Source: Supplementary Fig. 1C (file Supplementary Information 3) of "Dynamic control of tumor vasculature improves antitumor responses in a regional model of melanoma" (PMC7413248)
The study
The authors implant tumours under dorsal skin window chambers in living, anaesthetised mice, film the tumour-associated vessels by intravital microscopy, and test a protocol called "dynamic control": a 500 µl intravenous saline bolus, then two intravenous doses of phenylephrine, a vasoconstrictor (10 µg each, 3 min apart).

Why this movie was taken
It is the 4T1 breast tumour example (female BALB/c mouse), alongside examples from other tumour types. FITC-dextran, injected into the tail vein, is the fluorescent dye that marks blood in vessels (bright in this greyscale image); moving features in the dye let flow be followed. 2.5x objective, single view, with captions on the frames marking stages such as "Post treatment +3 minutes". The "2 x" label matches the stated playback at twice real speed. A date/time stamp is at upper left; the last frame reads 11-18 00:18:45:49, apparently hours, minutes, seconds and hundredths. The footage may be edited. No scale bar is given.

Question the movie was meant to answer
What happens, if anything, to blood flow in these tumour vessels during the protocol?

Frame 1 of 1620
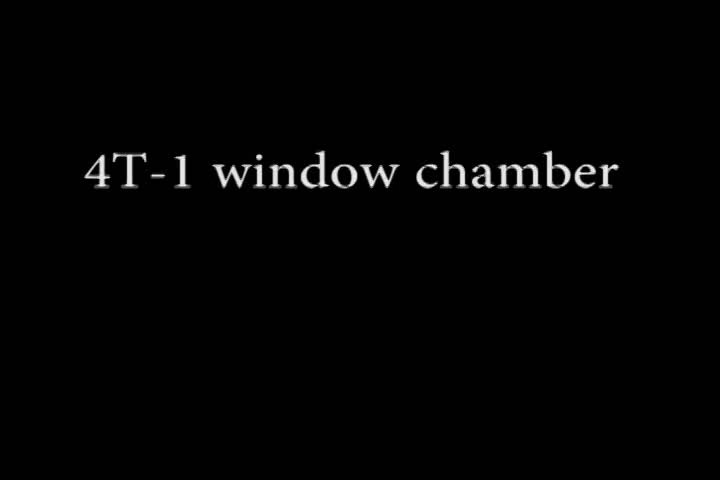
The system is a 4T1 mammary carcinoma growing beneath a dorsal skin window chamber in a living mouse, fed by vessels that connect to the skin's own arterioles and venules. FITC-dextran in the plasma fills the perfused lumens. Red cells exclude the dye, so passing cells and aggregates should make its pattern move wherever blood flows.

In normal skin, smooth muscle around arterioles sets resistance, and the pressure drop from artery to vein drives flow. In other work, tumour vessels are typically tortuous, leaky and poorly covered by contractile cells, so their flow depends heavily on upstream pressure and on neighbouring vessels competing for the same supply.

The protocol tests that dependence. Saline expands plasma volume and dilutes red cells, then phenylephrine activates α1-adrenergic receptors on smooth muscle, raising systemic pressure while narrowing responsive arterioles. Tumour flow could rise if the pressure gain dominates, or slow, stop or reverse if feeding arterioles constrict or host vessels divert blood. Later leakage of dye would be a separate matter of wall permeability.

The current state of the vessels is still unknown: this frame is only the title card naming the 4T1 chamber, so baseline calibre, flow and leakiness must come from later frames.

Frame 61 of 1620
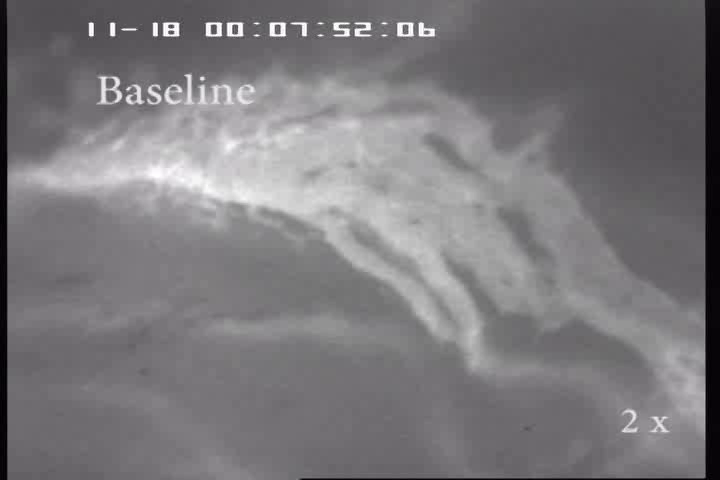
Before any treatment, the 4T1 tumour's vessels already form an open, disorganised bed. At the captioned baseline (clock 00:07:52), FITC-dextran fills broad, irregular channels that split and rejoin around slits of unlabelled tissue, then converge on a few wider trunks. Dye reached all of these lumens, so they were connected to the circulation, but a single still cannot show whether blood is moving now, how fast or in which direction, nor which trunk feeds and which drains.

This layout fits VEGF-driven growth, known in other tumours to give wide, poorly muscled vessels with few tapering arterioles. Parallel channels like these probably share a small pressure drop, so flow could easily shift between them. The brightest end of the bed, where fine ragged branches crowd together, may reflect overlapping vessels or a deeper dye column. Leakage is possible too, but the hazy surroundings also include out-of-focus vessels, so permeability cannot be judged yet.

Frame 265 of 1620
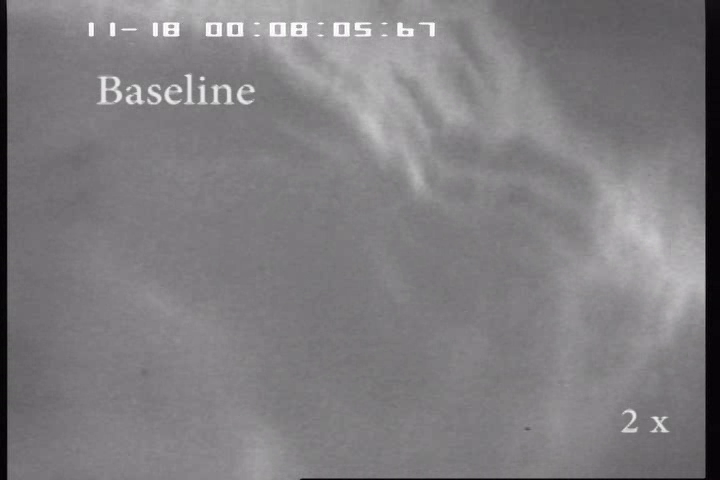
Blood is flowing through the untreated tumour bed, and in the side branches its direction is clear. When the tissue is still, the fine texture of the dextran, probably plasma between red-cell clumps, drifts along both paired branches from their shared far end toward the broad sheet. It moves roughly three branch-widths per second in the outer branch and about two in the inner. The branches therefore feed the sheet. Nothing can be followed reliably in the sheet itself, probably because blood there moves too far between successive views.

Channel widths, side branches and tissue slits keep their size and connections over these roughly 14 s, so baseline tone and pressure are probably stable. The whole bed twitches about every 0.7 s, near 85 times a minute, a rhythm that fits breathing in an anaesthetised mouse.

The wide trunk at the far end runs into a mesh of fine, looping vessels, seen as the field shifts. The bed thus lies between two ragged plexuses, possibly angiogenic sprouts, with no obvious arteriole-to-venule order. The late stepwise shifting and final blur affect every vessel together and far exceed the regular twitches, so the stage or the animal was moved; they are not a perfusion failure.

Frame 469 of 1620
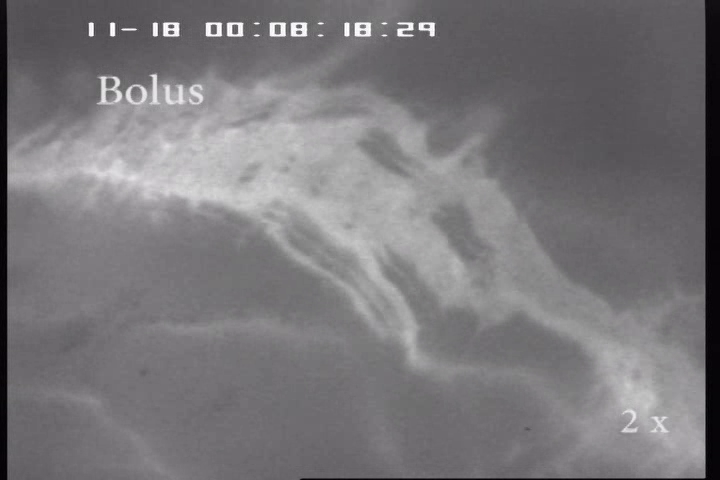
The tumour bed shows no resolvable response in the first roughly 6 s labelled "Bolus", and its side branches keep carrying blood toward the sheet. The dextran texture in both branches still drifts from their shared far end toward the sheet at much the baseline pace, about two branch-widths per second or somewhat more. Within about 2 s of the disturbance the vessels are back in focus with their former pattern, so that was movement of the animal or stage rather than perfusion failure; the regular breathing twitches are far smaller. Channel widths, side branches and dextran signal stay close to baseline.

The 500 µl bolus is large, perhaps a quarter to a third of a mouse's blood volume, so full mixing should dilute dye and red cells. Since flow continues but no dilution is seen, probably little saline has arrived, or compliant systemic veins are absorbing it; the caption need not mark the exact injection time.

Small unlabelled spots inside the broad sheet hold their places while blood moves, so they are probably tissue pillars or gaps between vessels rather than drifting red-cell aggregates. The side branches' doubled edges also appeared at baseline and fit tissue motion, not new lumens. Flow through the sheet is not resolvable here.

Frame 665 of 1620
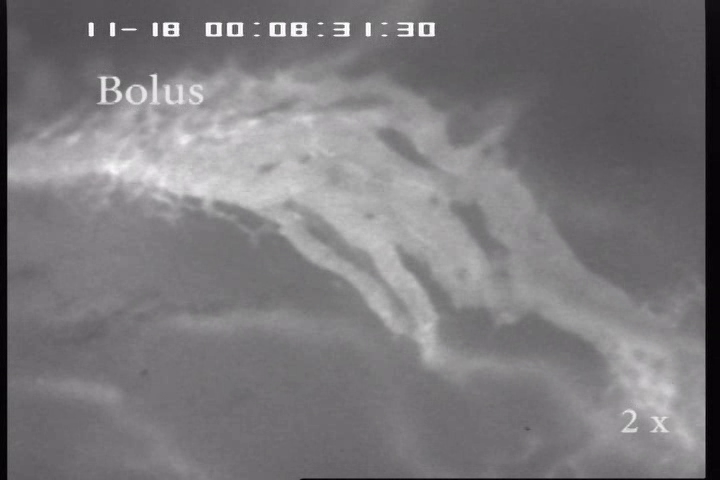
The 4T1 bed stays open and flowing about 19 s into the "Bolus" caption, without clear dilation, constriction or dye washout. In both side branches the dextran texture still moves from the shared far end toward the sheet, about three branch-widths per second in the outer and two in the inner, as at baseline. Breathing twitches also keep their baseline rhythm of about 0.7 s. The branches now appear as two evenly filled lumens. Their earlier doubled edges vanished within about 2 s, along with ragged edges on the tissue slits, so tissue motion explains this better than a red-cell core being flushed out. Fine loops along the margin and mesh at the far end sharpen as the tissue settles, so they are not new vessels.

Blood in mice typically recirculates within seconds, so a full bolus given at caption onset should have begun diluting the dye. Its absence in a moving stream suggests slow or later injection, with systemic veins storing volume; automatic camera gain could also mask dilution.

Small bright grains in the sheet are probably uneven plasma carried by flow too fast to follow there. Several unlabelled spots stay put, supporting tissue pillars or intervascular gaps.

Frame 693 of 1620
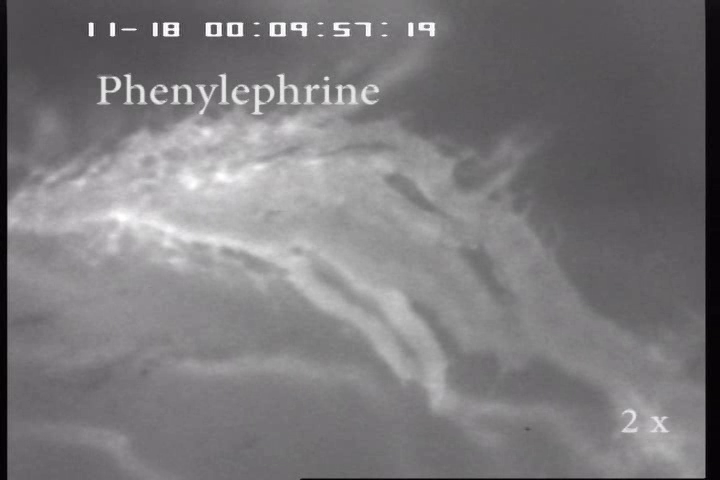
Across a cut of about 85 s, the dextran pattern becomes uneven between neighbouring tumour channels. The broad sheet and, less so, the far trunk look dimmer and smoother, while the sheet's lower margin and the paired side branches stand out as a bright, continuous path. One explanation is that diluted plasma from the saline bolus has reached the sheet, while the branches, which carried blood into the sheet before the cut, receive less diluted blood from another feeder. However, the whole bed has shifted and the far mesh has blurred, so a change in tilt or focus could explain part of this contrast.

Most small unlabelled spots in the sheet have faded while the larger tissue slits remain, which weakens my tissue-pillar reading: some may have been stalled red-cell aggregates that cleared, although blur could hide them too.

The main channels remain open, with no convincing narrowing. The "Phenylephrine" caption has only just appeared, so these differences may predate α1-driven constriction and cannot be attributed to it. One fresh view after the cut cannot show whether flow has changed as well.

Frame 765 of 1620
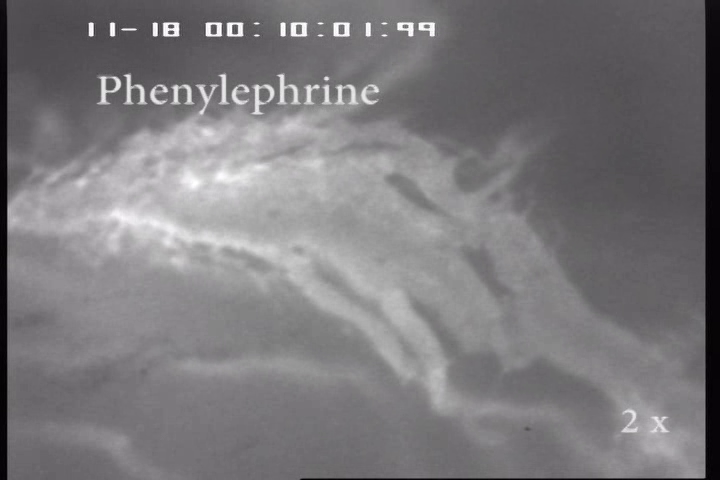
Blood is moving steadily through the tumour in the first roughly 5 s under the "Phenylephrine" caption, but slowly. The dextran texture now travels as a continuous drift: along the far trunk toward the sheet, through the sheet toward the bright near end, and along both side branches from their shared far end toward the sheet. The trunk is fastest and the sheet nearly as fast. The branches creep at under one branch-width per second, about a quarter of the baseline pace in the outer and a third in the inner. The trunk and the branches therefore feed the sheet, which empties toward the near end. Surrounding tissue shows no such drift, so this is flow rather than breathing.

The channels keep their widths and the tissue slits stay open, so the slowing does not come from narrowing here. A lower pressure drop across the bed is likelier, from constricted feeders or raised outflow pressure outside the view. In small rat sarcomas angiotensin II lowered red-cell flux, presumably by constricting host feeders [PMC2363484].

The slowing arose during the cut. It is already present when the caption appears, so saline, phenylephrine given earlier, anaesthesia or a spontaneous change cannot be separated.

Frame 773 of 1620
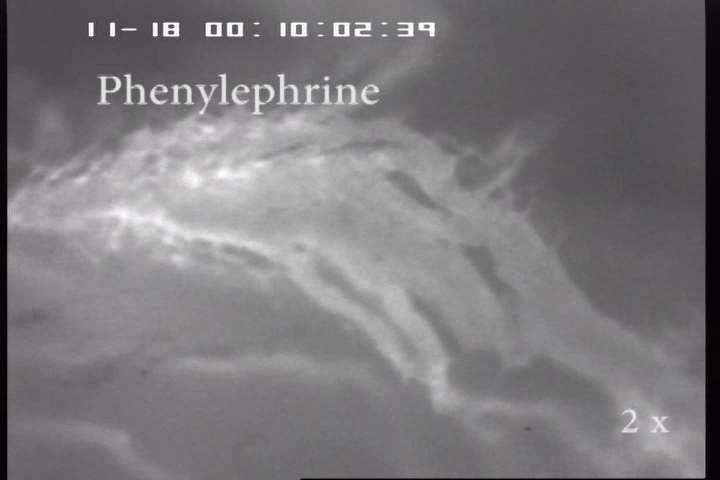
The tumour bed rides through what is probably one breath rather than a vascular response. Within 0.4 s by the clock, the sheet, the paired side branches and the separate deeper vessels below them lurch together, then return almost to where they started. Constriction would narrow some segments more than others and would not reverse this fast. Here the channel widths, tissue slits and bright lower margin all come back unchanged, so phenylephrine still has no resolvable effect on calibre or filling.

This breath comes 2.8 s after the one before it. At baseline and under "Bolus" the twitches came every 0.7 s, so breathing has slowed about fourfold. A pressor reflex could contribute, but so could deepening anaesthesia, and the change began during the cut.

A small unlabelled spot within the sheet is distinct at first and fades with the displacement, whereas the spot at the branch junction returns sharply. Refocusing is the simplest reason, because an aggregate carried by the flow would travel toward the near end instead of fading in place. The interval is too short and too blurred to measure flow itself.

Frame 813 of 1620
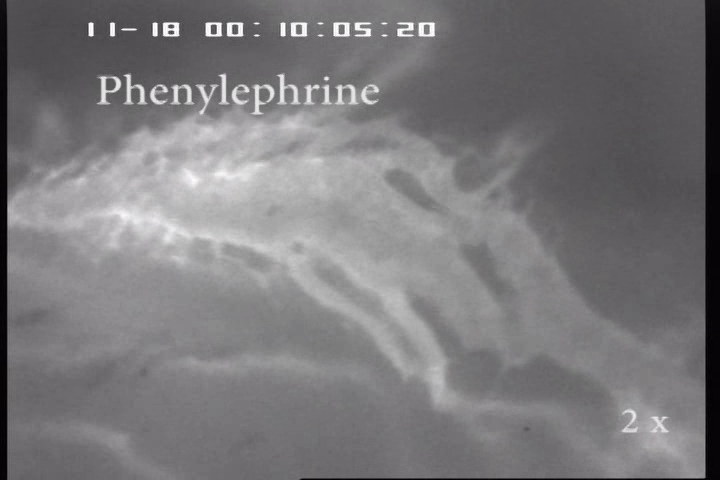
The 4T1 bed keeps flowing at the same slow pace about 8 s under the "Phenylephrine" caption. For nearly 3 s by the clock the dextran texture drifts along the trunk into the sheet, through the sheet toward the near end and along the side branches toward the sheet, with no stop and no change of direction. The branches, sheet and trunk keep their calibre and filling. Whatever lowered the pressure drop across the bed is therefore steady over these seconds, with no further constriction resolvable here. Only at the very end do the slits beneath the sheet's lower margin look wider and the thin slit along its upper side smear. Because separate structures change abruptly and together, another breath tilting the tissue probably explains this better than local narrowing of vessels.

The small unlabelled spot inside the sheet is visible again and holds its place while blood texture streams around it, so it did not disperse and was not carried away. It is more likely a tissue pillar, a gap or something overlying the vessel, although an aggregate stuck to the wall remains possible. Upstream arterioles could still be responding unseen.

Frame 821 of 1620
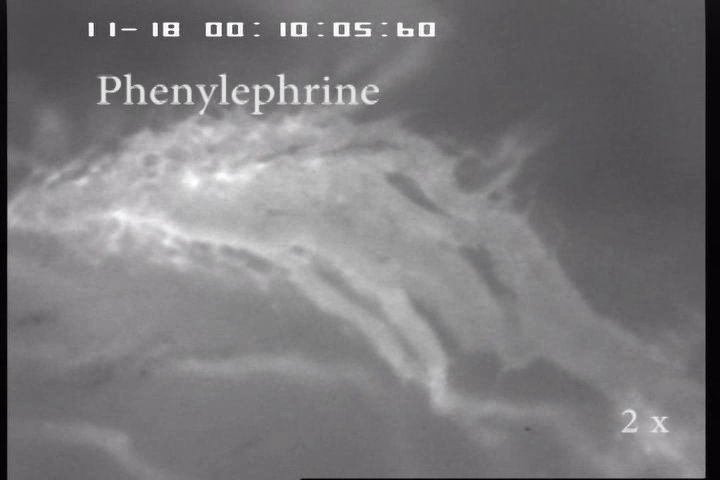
The tumour bed tilts back within 0.4 s by the clock, so the wider slits at the last frame came from movement, probably a breath, and not from vessels narrowing beside them. Slit edges double and smear midway. By the end, the slits below the sheet's lower margin and between the paired side branches are slimmer, and the thin slit along the upper side is sharp again. α1-driven constriction or dilation would be unlikely to reshape so many separate structures together this quickly.

The small unlabelled spots inside the sheet and at the branch junction stay in place but flatten together, the inner one into a faint streak. Shared foreshortening of tilted tissue explains this better than a red-cell aggregate stretching in flow, though it does not prove either is a pillar.

The branches, sheet and trunk remain filled with FITC-dextran, so no phenylephrine effect on calibre is resolvable. The breath hides the slow drift of blood during these few frames.

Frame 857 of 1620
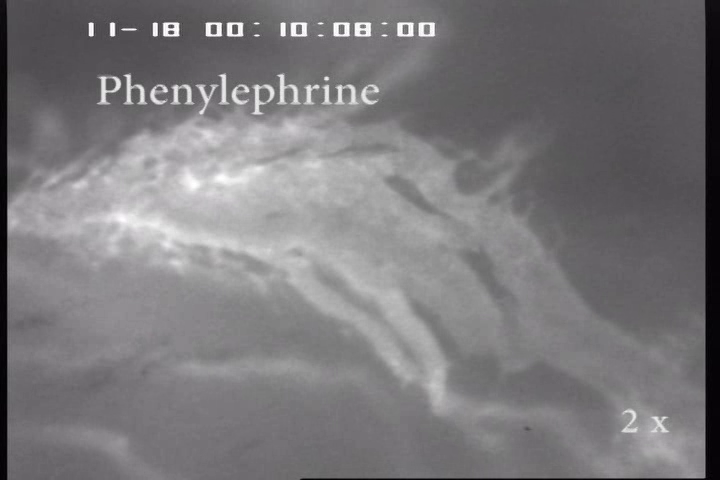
The tumour bed is quiet for these 2.4 s and its blood keeps drifting slowly in the original direction: from the trunk into the sheet, on toward the near end, and from the side branches' shared far end into the sheet. The pace matches that when the caption appeared, so neither stasis nor reversal has developed. The channels keep the same calibre, and the tissue slits stay open at nearly constant width. About 11 s into the "Phenylephrine" caption, an intravenous dose given at its onset could be starting to reach arteriolar muscle and raise systemic pressure. These channels show neither constriction nor passive distension nor faster flow, which fits poor contractile cover, but the injection time is unknown and upstream arterioles are unseen.

The unlabelled streak inside the sheet becomes a compact spot again within 0.4 s and then stays put, as does the spot at the branch junction. That recovery supports movement as the cause of their flattening. Because the dextran mottling around them moves while they do not, they are more likely pillars, gaps or overlying tissue than circulating red cells.

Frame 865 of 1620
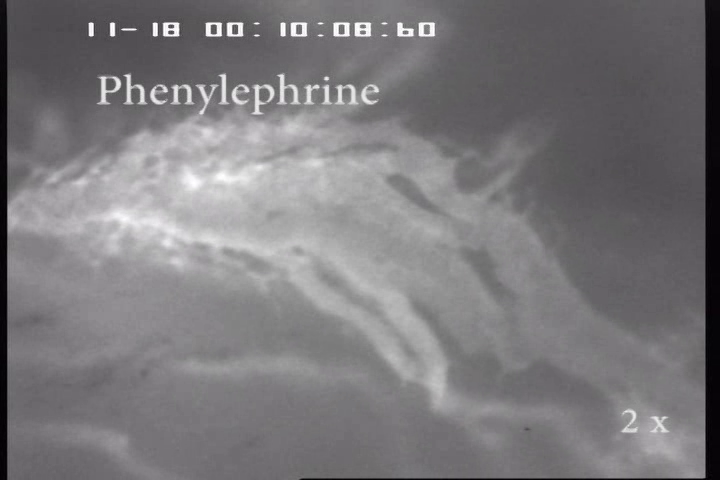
The tumour bed goes through another brief jolt, most likely a breath, and the vessels return unchanged. Within 0.2 s by the clock, the slits below the sheet's lower margin blur and fade, its brightest patches dim and the side branches shift. By 0.4 s they are nearly back, and by 0.6 s they are sharp. Similar jolts came roughly 3 s and 6 s earlier. About 20 breaths a minute is slow for a mouse, and in this chamber the same twitches came about four times as often at baseline and under "Bolus". Breathing has therefore probably slowed, whether by a pressor reflex or deeper anaesthesia, although shallow breaths might no longer move the tissue.

Local dimming and recovery this fast fit tissue leaving focus, not dextran washing out and refilling. The spots in the sheet and at the branch junction reappear in place. Nearly 12 s into the "Phenylephrine" caption, no α1-driven narrowing or pressure-driven distension is resolvable; the jolt is too brief and blurred to measure flow within it.

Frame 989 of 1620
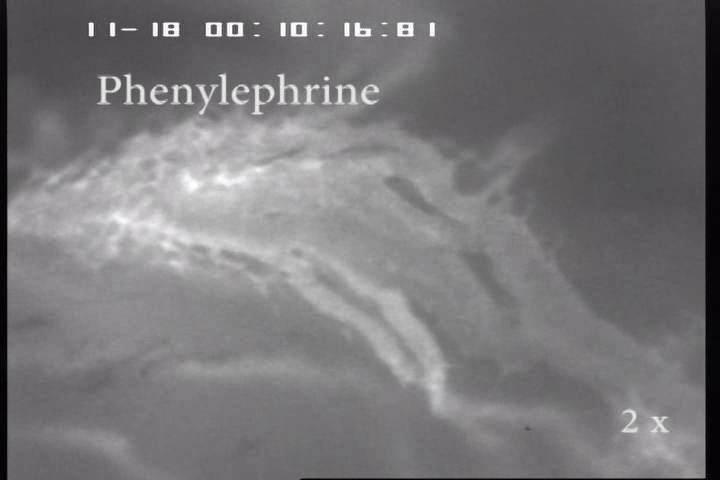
Blood that is less strongly labelled is entering the tumour bed along the trunk, about 20 s into the "Phenylephrine" caption. Over these 8 s by the clock the trunk dims first at its far end and then nearer the sheet, and the trunk side of the sheet dims after that. The near-end part of the sheet does not follow within the interval. This order matches the flow, because the dextran texture keeps drifting from trunk to sheet to near end at an unchanged pace. Late-arriving saline mixed into upstream blood, or a rise in its red-cell content, would do this.

The dimming builds over several seconds, unlike the brief breathing jolts. It does not reflect flow stopping, since trunk, sheet and side branches all keep moving, the branches still at well under their baseline speed. The far halves of the side branches stay bright and even gain slightly, so their supply is probably separate from the trunk's. The stretch of the inner branch nearest the sheet dims as the sheet does.

No channel empties, closes or narrows convincingly, and the spots in the sheet and at the branch junction stay put. Neither stasis nor reversal has appeared, and constriction of feeders outside the view remains possible.

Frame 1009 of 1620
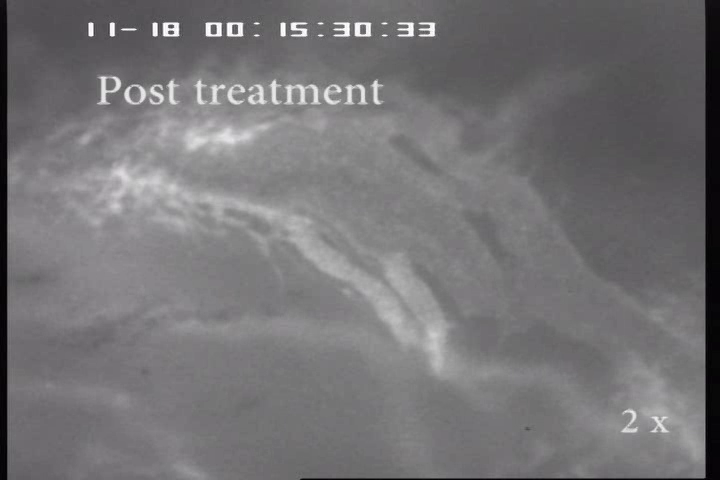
The tumour bed remains perfusable after treatment, but its dextran distribution is more uneven. After a cut of just over 5 min by the clock, the broad sheet and far trunk barely stand out from the surrounding tissue, while the paired side branches and the sheet's lower margin stay bright. The inner branch is bright only in its distal half, and its stretch nearest the junction has faded to a thin line.

That fading probably reflects less dyed plasma in this segment: blood diluted by saline, packed red cells in slowed flow, or partial collapse at lower filling pressure. Dye clearance or bleaching could dim the whole bed but would not easily pick out part of one branch. A change in tilt or focus could, since the bed has shifted and its margin mesh is blurrier.

The sheet's outline and large slits persist, arguing against wholesale constriction. The small spots in the sheet and at the junction are no longer distinct, which weakens my pillar reading. Neither flow nor the second dose can be seen here.

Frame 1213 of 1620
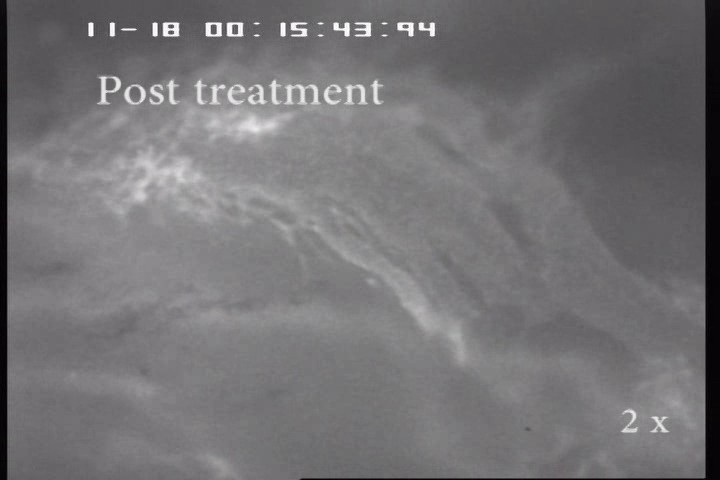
The tumour's blood flow reverses on camera. For the first 2 s or so by the clock the dextran texture still drifts slowly from the trunk through the sheet toward the near end. It then slows, and at about 00:15:33 it turns. By 00:15:37 the sheet, trunk, near-end mesh and both side branches all carry blood the other way, from the near end toward the trunk and from the sheet toward the branches' shared far end. The branches run at about one branch-width per second. That is slower than at baseline and somewhat faster than, but opposite to, their drift under "Phenylephrine".

The branches make this visible. Poorly labelled blood from the sheet pushes the bright column out of the inner branch and then out of the outer, starting at the sheet end in each. By the end only the far half of the outer branch and the shared tip still shine. Surrounding tissue shows no drift, the direction is the same across several breaths, and the branches keep their width, so movement, clearance or collapse does not explain it.

A reversed pressure gradient across the bed is required: pressure at the far feeders fell below that at the near end. Constricted host feeders or waning phenylephrine could do this. So could a spontaneous shift, since red-cell flux in mouse tumours often changes twofold or more within an hour [PMC2033835].

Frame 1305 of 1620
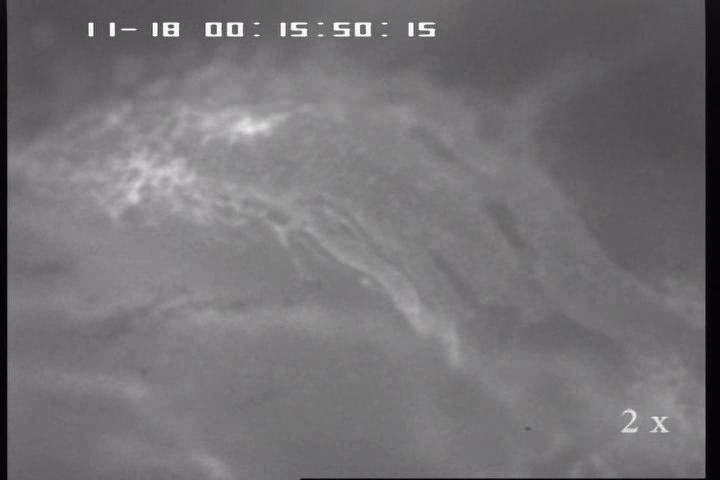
The reversed flow is dying away. At first the dextran texture still runs backward in the sheet, trunk and both side branches, away from the near end. In the outer branch it halves to about half a branch-width per second over the next 2 to 3 s, and in the last 1 to 2 s no drift can be resolved anywhere. The bed has probably come close to stasis, although fading contrast in the emptied channels also makes slow flow harder to see.

Meanwhile the outer branch's bright column dims further and breaks up toward the far end, while its outline persists as two thin bright edges around a duller core. That fits red-cell-rich or diluted blood moving down the centre with a sleeve of dyed plasma along the wall; dye held in or just outside a leaky wall would look similar. The branch keeps its width, so it has not collapsed.

Three probable breaths blur the whole bed briefly, and the dimmer pattern remains each time it settles. The ragged mesh at the sheet's near end stays bright, so dilution is not uniform: its plasma may be poorly exchanged, separately fed or partly leaked. The slowing shows the reversed pressure difference was small and short-lived, but nothing here ties it to phenylephrine.

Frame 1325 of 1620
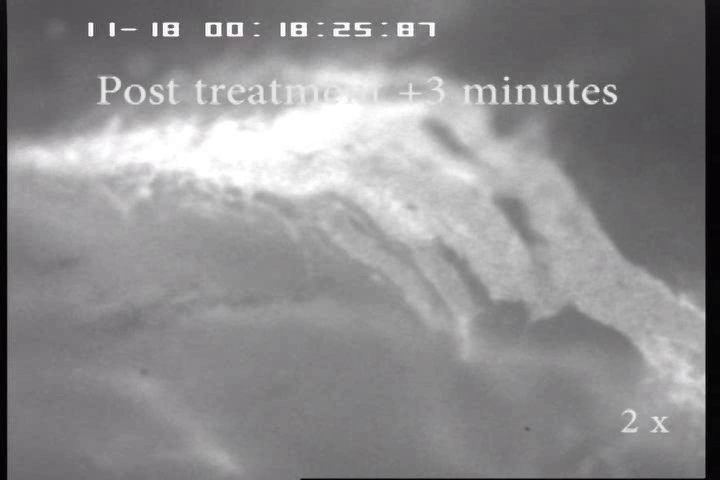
The tumour's main route has refilled with strongly labelled plasma by about 3 min after treatment, so the sheet was not permanently shut down. Across a cut of just over 2.5 min by the clock, the sheet and far trunk change from barely distinguishable to brilliant, while the side branches fill evenly but stay dimmer. Surrounding tissue and the deeper vessels brighten only modestly, which argues against camera gain alone. Dilute blood cannot regain this much dye by itself, so an unannounced FITC-dextran top-up is likely. Flow delivering dye-rich plasma from elsewhere, or dispersal of packed red cells, could contribute.

Brightness falls from the near end toward the trunk. That gradient does not show which side the dye came from, because overlapping vessels or a thicker dye column at the near end would look the same, and the brightest part saturates the image. The inner branch is filled again, so it had not permanently collapsed. The slits and a small unlabelled spot in the sheet are back, favouring fixed tissue gaps. The refilling itself was not filmed, so its speed, route and link to phenylephrine remain unknown.

